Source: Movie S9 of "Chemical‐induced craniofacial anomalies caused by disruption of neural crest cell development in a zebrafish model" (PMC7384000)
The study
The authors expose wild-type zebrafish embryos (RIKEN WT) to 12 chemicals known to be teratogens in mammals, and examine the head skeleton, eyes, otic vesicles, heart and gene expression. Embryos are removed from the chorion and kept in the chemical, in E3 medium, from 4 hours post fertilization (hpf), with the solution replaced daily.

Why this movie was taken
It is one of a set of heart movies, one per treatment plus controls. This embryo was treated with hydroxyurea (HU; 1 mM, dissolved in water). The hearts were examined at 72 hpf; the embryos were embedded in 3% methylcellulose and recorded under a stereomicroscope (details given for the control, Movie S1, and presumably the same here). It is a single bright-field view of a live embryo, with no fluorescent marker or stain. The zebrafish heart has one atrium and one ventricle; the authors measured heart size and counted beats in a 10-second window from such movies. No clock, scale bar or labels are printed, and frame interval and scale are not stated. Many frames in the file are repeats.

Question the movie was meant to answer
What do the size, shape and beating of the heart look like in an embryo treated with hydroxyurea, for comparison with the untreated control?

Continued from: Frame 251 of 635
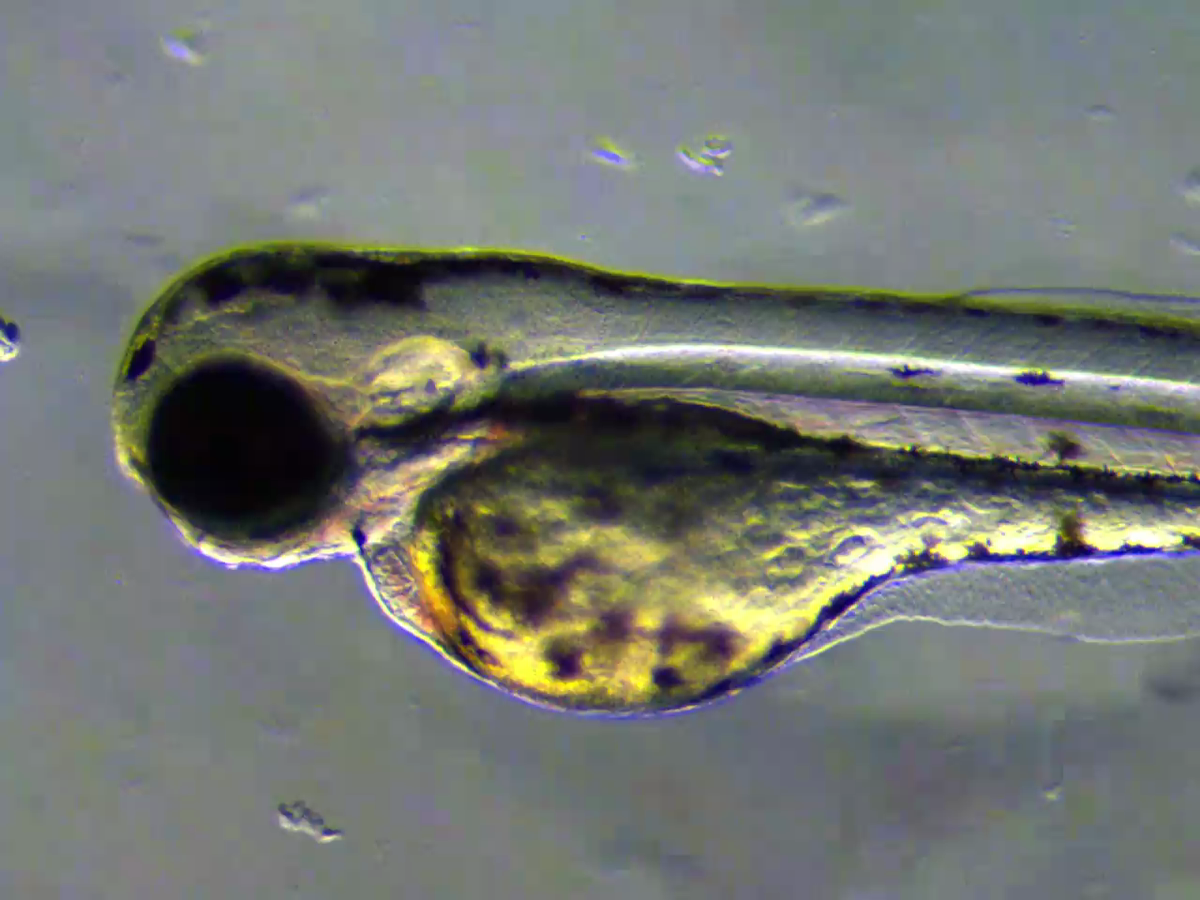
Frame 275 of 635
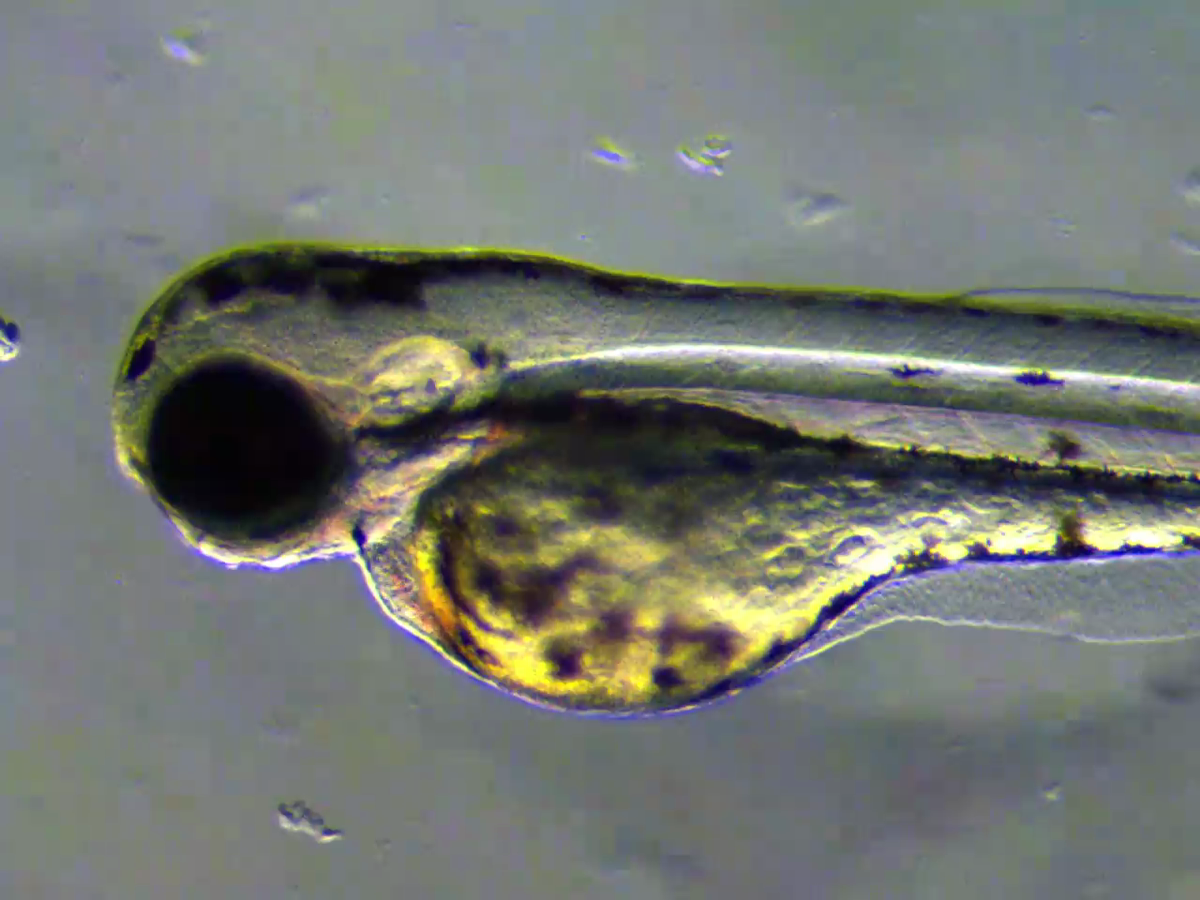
The ventricle completes one filling and contraction. Its lumen starts pale and crossed by wall-like lines while the belly end of the heart, the presumed atrium, fills strongly. A small, weaker than usual compact centre appears in the middle of the heart, and blood then spreads broadly through the chamber next to the head as the belly end clears. The broad tint leaves from the head side, and by now the lumen there is pale; the small tinted centre that remains near the middle is probably residual blood or blood at the atrioventricular canal.

The central tint seen during emptying could suggest that myocardium squeezes erythrocytes together before ejection. It is fainter than the compact centre that precedes filling, though, and the head-side lumen empties around it, so it adds little to that idea. The atrium is refilling while the ventricle contracts. The pericardium remains unswollen, so hydroxyurea has left a coordinated-looking pump.

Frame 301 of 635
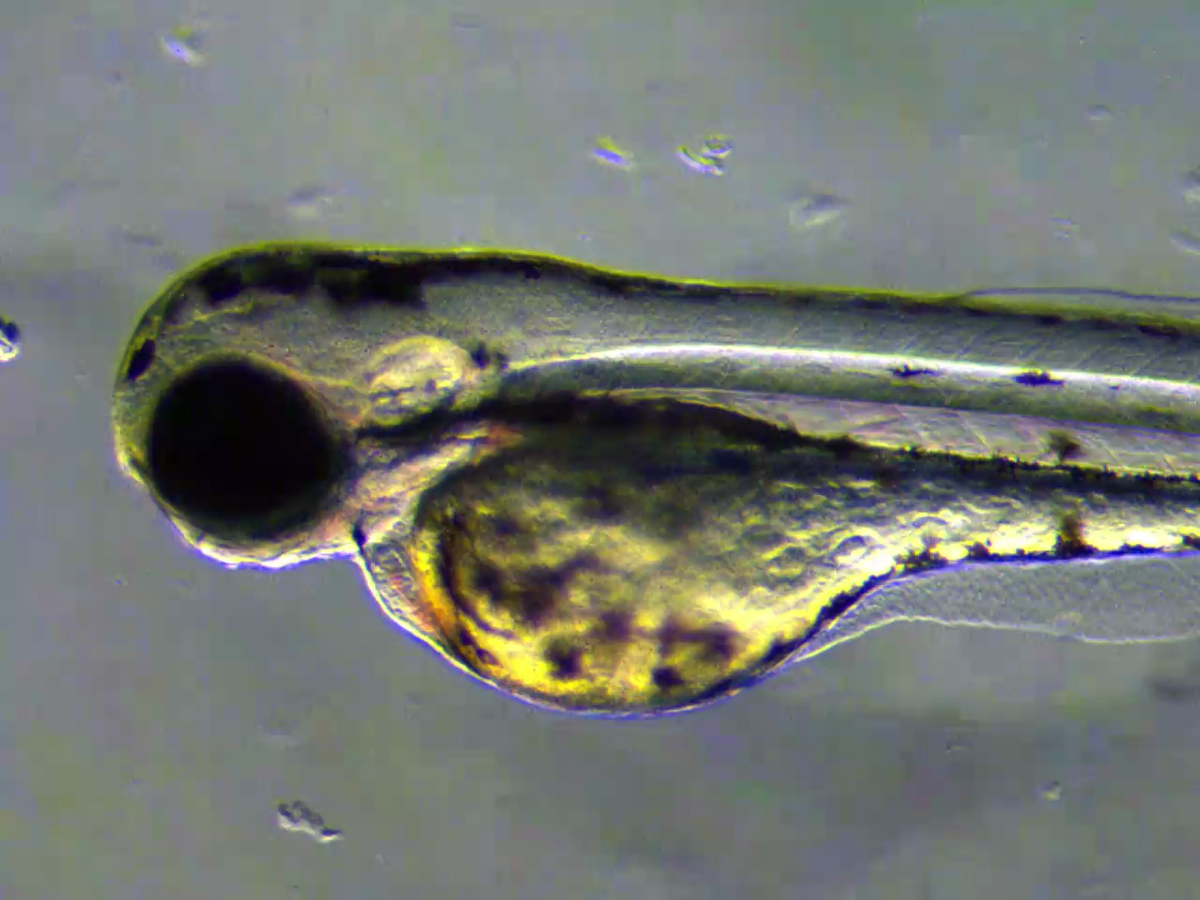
The ventricle fills and contracts once and is now pale, while the atrium has refilled and is about to deliver the next beat. From its nearly emptied state, the lumen gains a compact tinted centre in the middle of the heart, which strengthens and spreads into a broad pool next to the head, then leaves. The small centre seen now appears in a pale ventricle, not after the squeezing of a full one, so it is probably the first blood at the atrioventricular canal.

The presumed atrium at the belly end clears as the ventricle fills and is now strongly tinted, the opposite of the ventricle. A pale stage separates the broad pool from the new centre, so the ventricle ejected before the next filling. The repeated cycle and unswollen pericardium show that hydroxyurea has not stopped this heart's rhythmic pumping; cardiomyocyte number and output remain unknown.

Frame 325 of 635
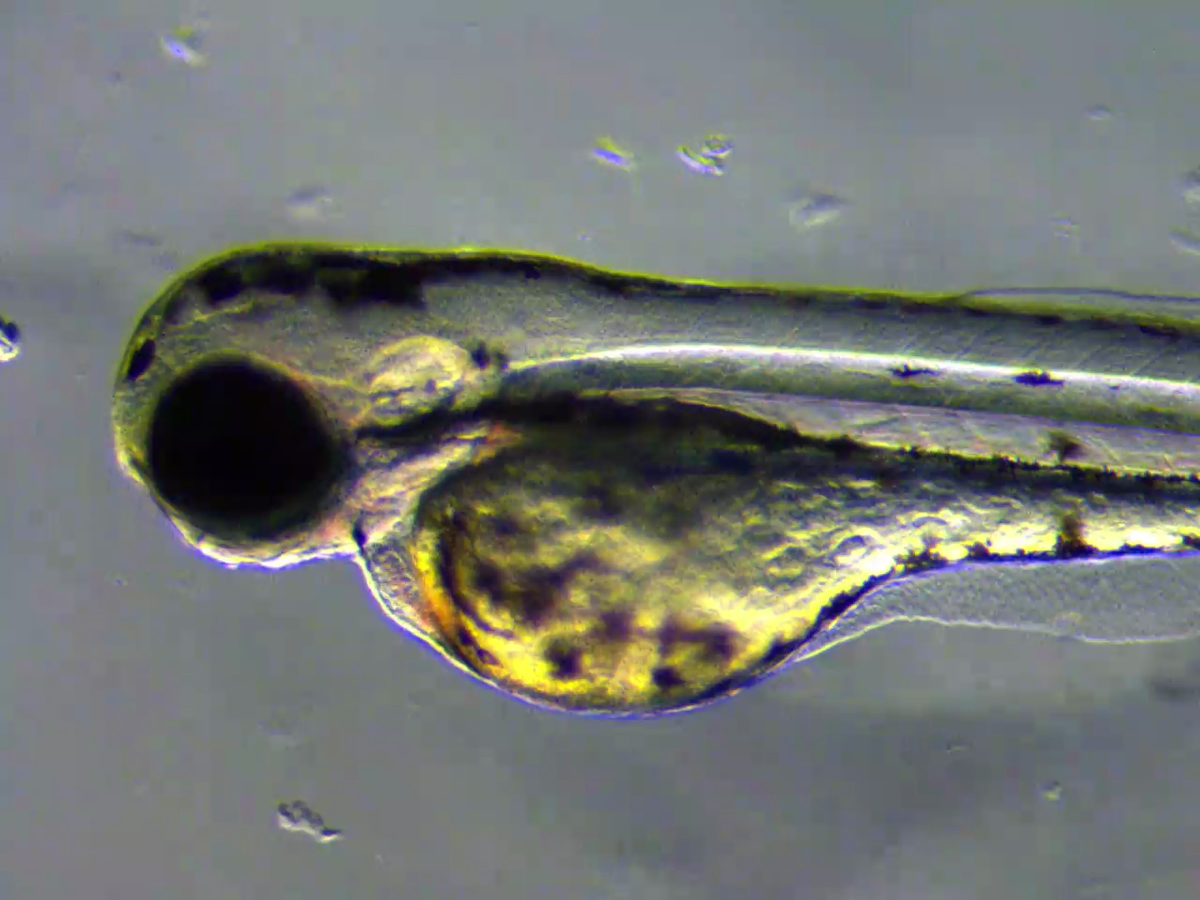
The atrium empties into the ventricle, which fills and then ejects while the atrium refills. From a weak tint, the ventricle develops a concentrated centre in the middle of the heart that strengthens and broadens, then becomes a diffuse tint within a visible wall next to the head, and finally fades to the pale chamber seen now. The belly end of the heart is full of blood at the start, loses it sharply as the concentrated centre broadens, and is tinted again as the ventricle pales. This opposite phase supports working atrioventricular conduction. The band on the yolk shows no such loss and regain.

The concentrated stage comes before the diffuse one, as in earlier beats. Inflow through the atrioventricular canal that then spreads into a relaxing lumen explains this better than contraction crowding the erythrocytes together. The pericardium remains unswollen, so pumping continues without visible fluid build-up under hydroxyurea.

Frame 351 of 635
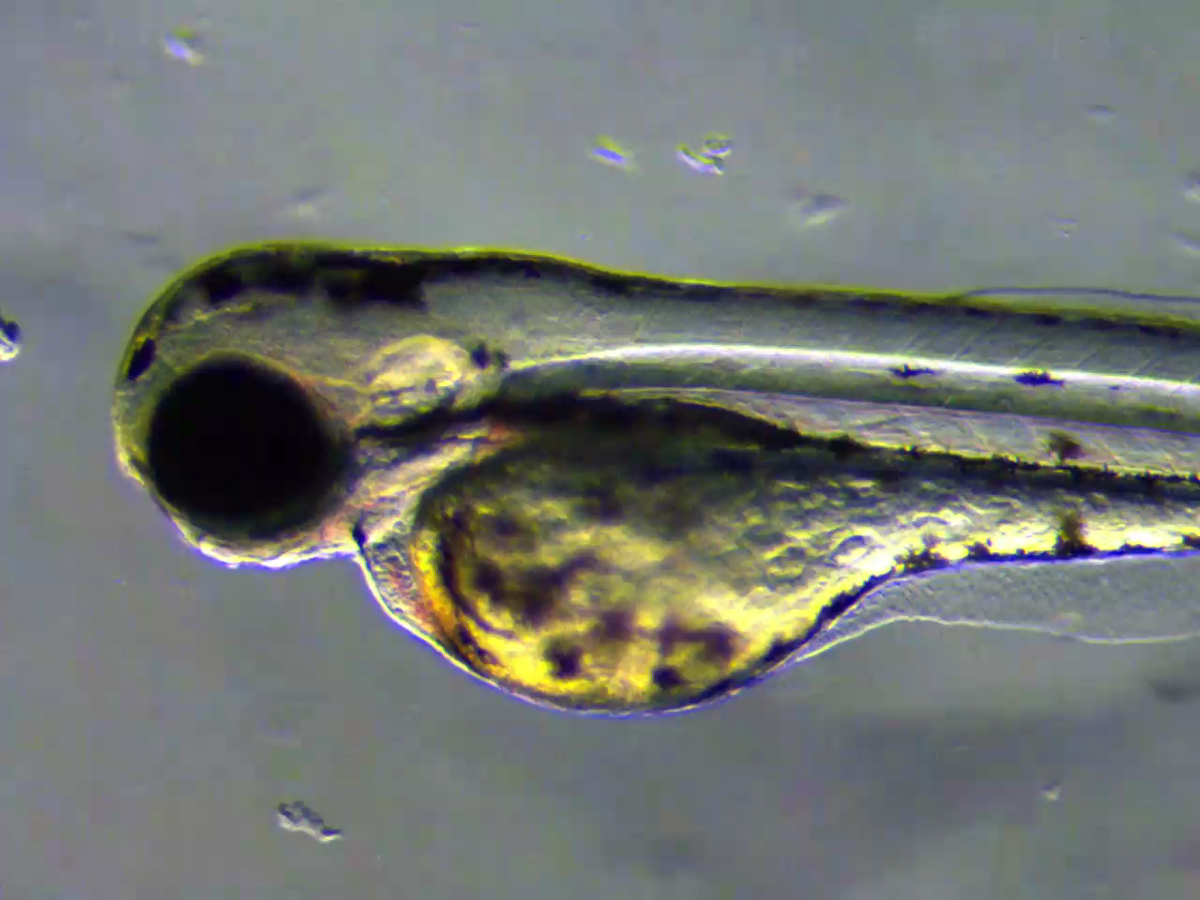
The ventricle refills from its pale, nearly emptied state, ejects, and is pale again now with the next beat about to begin. The lumen stays pale at first, gains a tinted centre in the middle of the heart that spreads toward the head, becomes a weaker, broad tint, and then clears until wall-like lines show. The small tint in the middle of the heart now is not a filled ventricle: the head-side lumen is pale, while the presumed atrium at the belly end is strongly tinted. Blood is therefore probably just reaching the atrioventricular canal.

The concentrated centre again comes before the broad stage, so inflow that spreads into a relaxing lumen remains the best explanation. The emptying looks as complete as in the last beats. The pericardium remains unswollen, so this hydroxyurea-treated heart still pumps rhythmically.

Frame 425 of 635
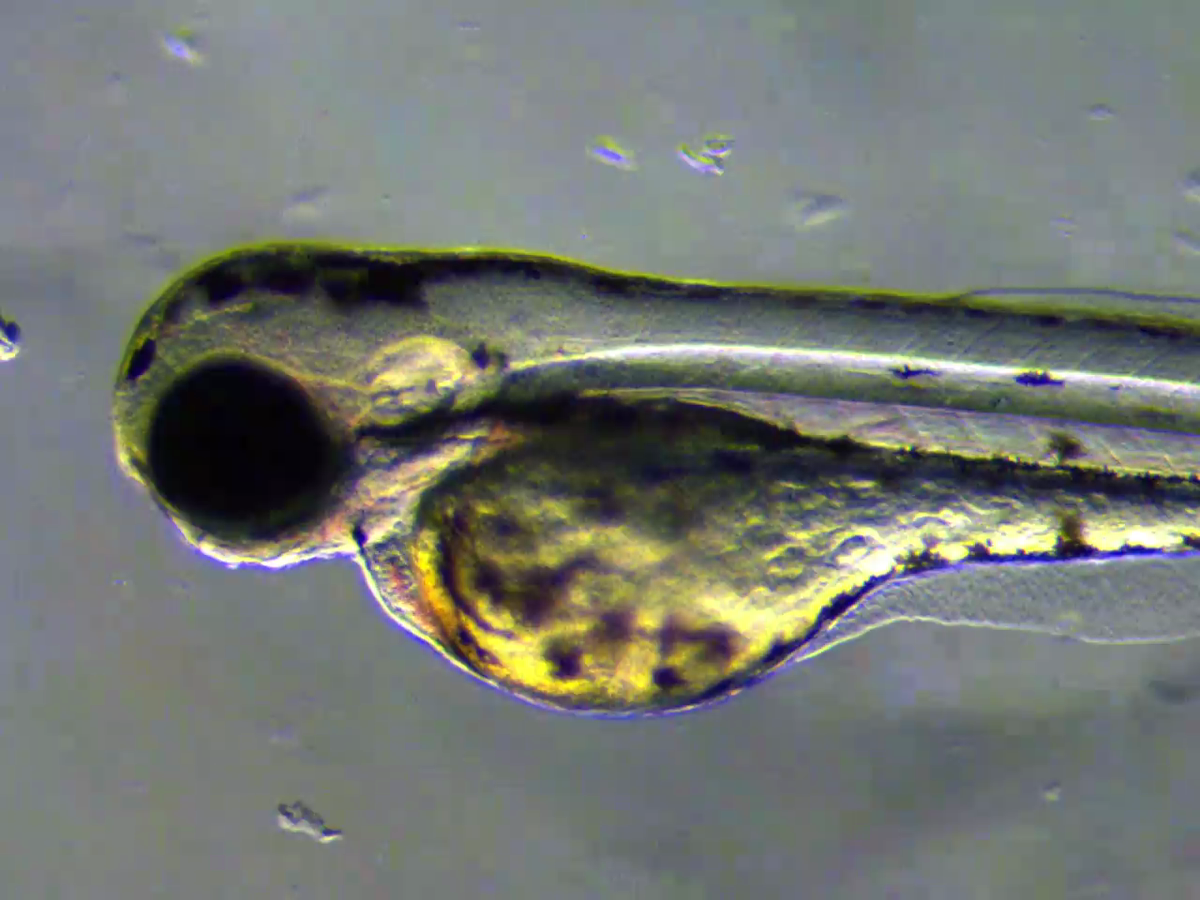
The ventricle keeps a steady rhythm, ejecting three times in this stretch, at nearly equal spacing of about 24 frames. Each beat runs in the same order: a compact tinted centre in the middle of the heart, a broad tint through the chamber next to the head, then a pale chamber crossed by wall-like lines. At the current frame the ventricle is pale, with only a small central tint, and the presumed atrium at the belly end is full. Even spacing is what a regularly firing pacemaker would give, and it argues against gross arrhythmia under hydroxyurea. Because the frame interval is unknown, the spacing cannot be turned into beats per minute.

The belly end of the heart clears each time the compact centre strengthens and refills as the ventricle pales, so every ventricular filling seen here follows an atrial emptying, as expected when each pacemaker impulse is conducted across the atrioventricular canal. The pericardium remains unswollen, with no sign that pumping is failing.

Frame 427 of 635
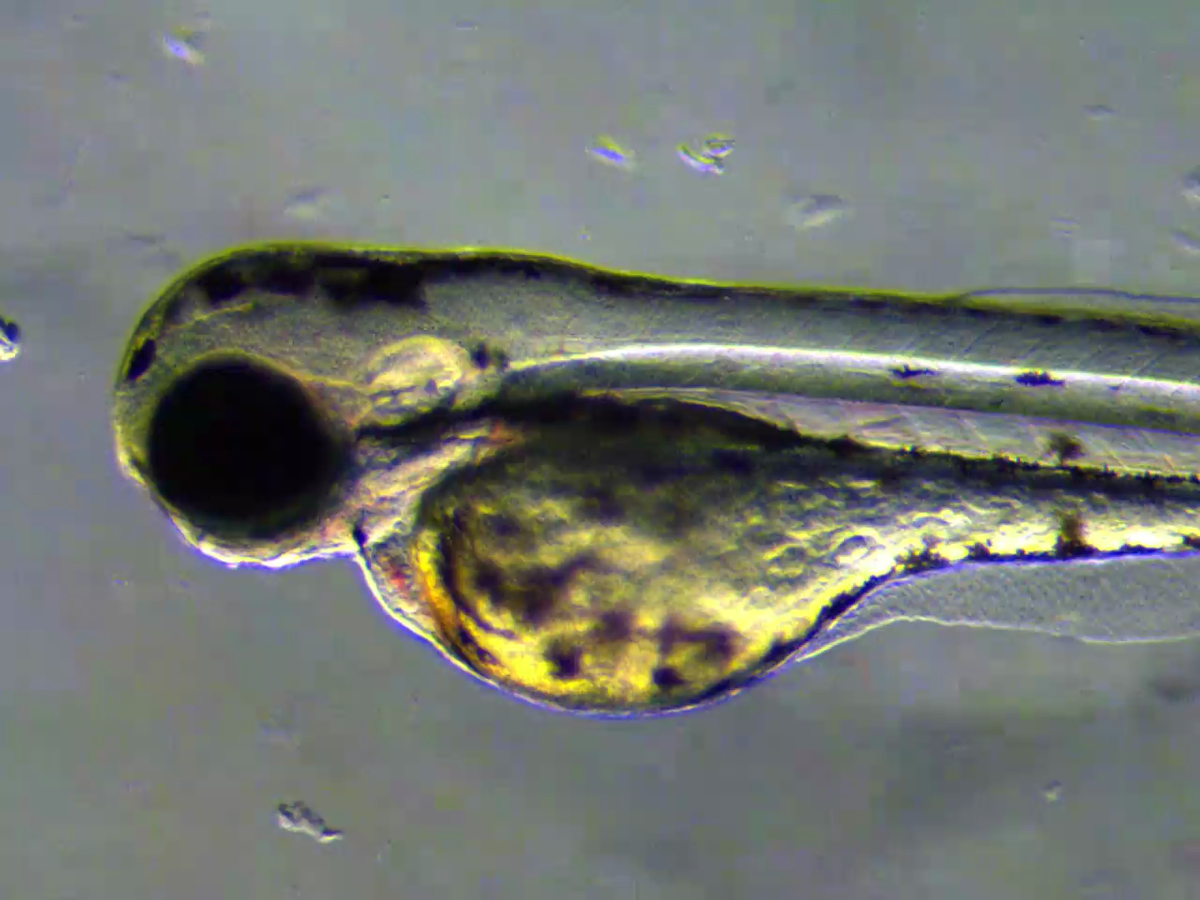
The atrium is passing blood into the ventricle. Over this very short step, the haemoglobin tint in the middle of the heart sharpens from a faint, elongated patch into a stronger centre, and the ventricular lumen next to the head also gains tint. At the same time, the tint weakens at the belly end along the front of the yolk, where the atrium lies. Simultaneous loss there and gain in the ventricle fits erythrocytes moving through the atrioventricular canal. If the ventricle were already contracting, the atrium would be expected to refill instead.

The step covers less than a tenth of a beat, so no beat can have been missed, and it shows the compact centre forming by inflow. A closing ventricular wall crowding blood already inside would not explain why the ventricle gains blood as the atrium loses it. The pericardial outline hardly moves, so the change is within the heart. Stroke volume remains unknown.

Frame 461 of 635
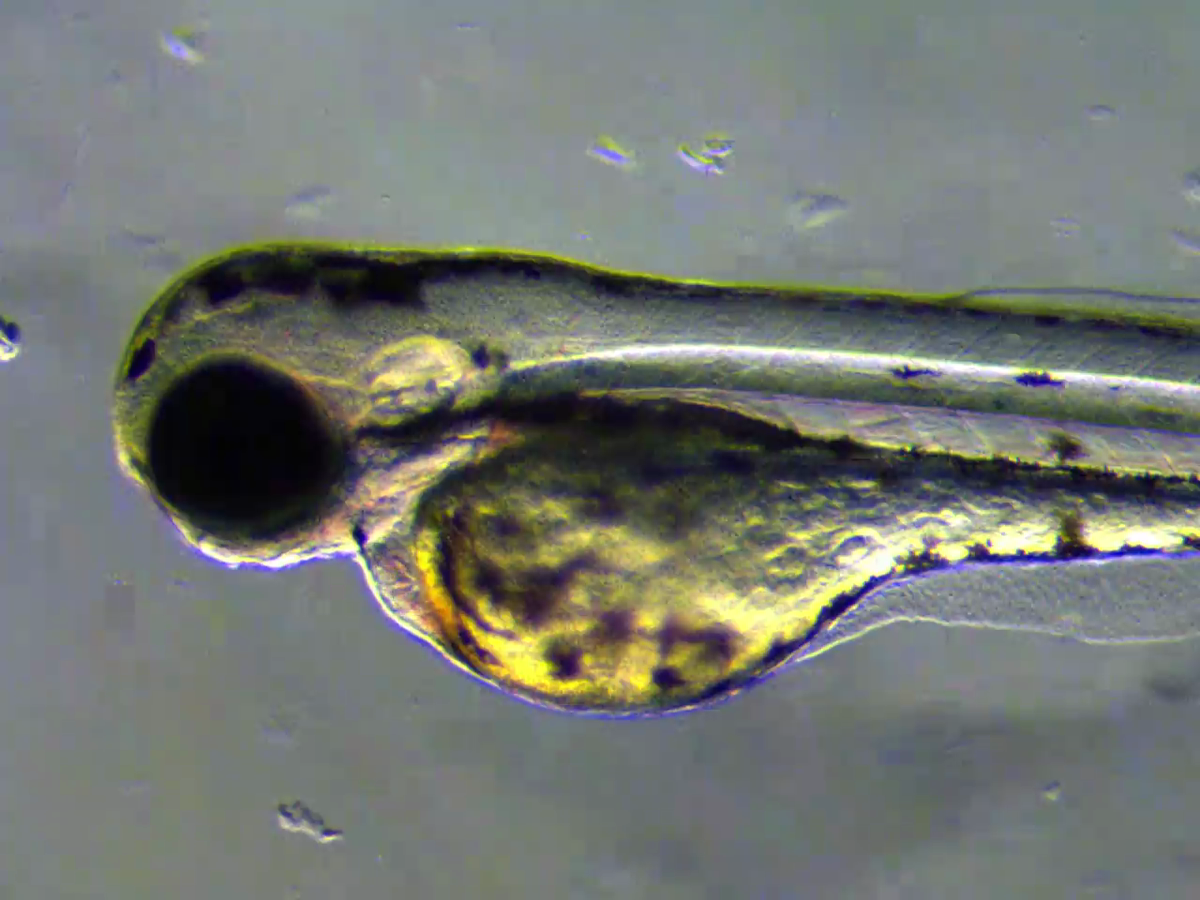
The ventricle finishes filling, empties, refills and is starting to empty again, so the heart is still cycling under hydroxyurea. The compact centre spreads into a broad, weaker tint next to the head, which then leaves as wall-like lines show. A new compact centre builds in the middle of the heart over several frames and becomes broader and softer as it fills the chamber, before the tint begins to thin at the current frame. This thinning fits ventricular myocardium closing and expelling erythrocytes through the outflow tract.

The diffuse tint before the new centre is the end of one beat and the one after it is the filling of the next, so seeing it on both sides does not put the order in doubt: compact inflow, broad filling, then ejection. The belly end of the heart gains blood while the ventricle is pale, loses it as the new centre spreads, and gains it again now, in line with atrial refilling during ventricular contraction. The pericardium remains unswollen.

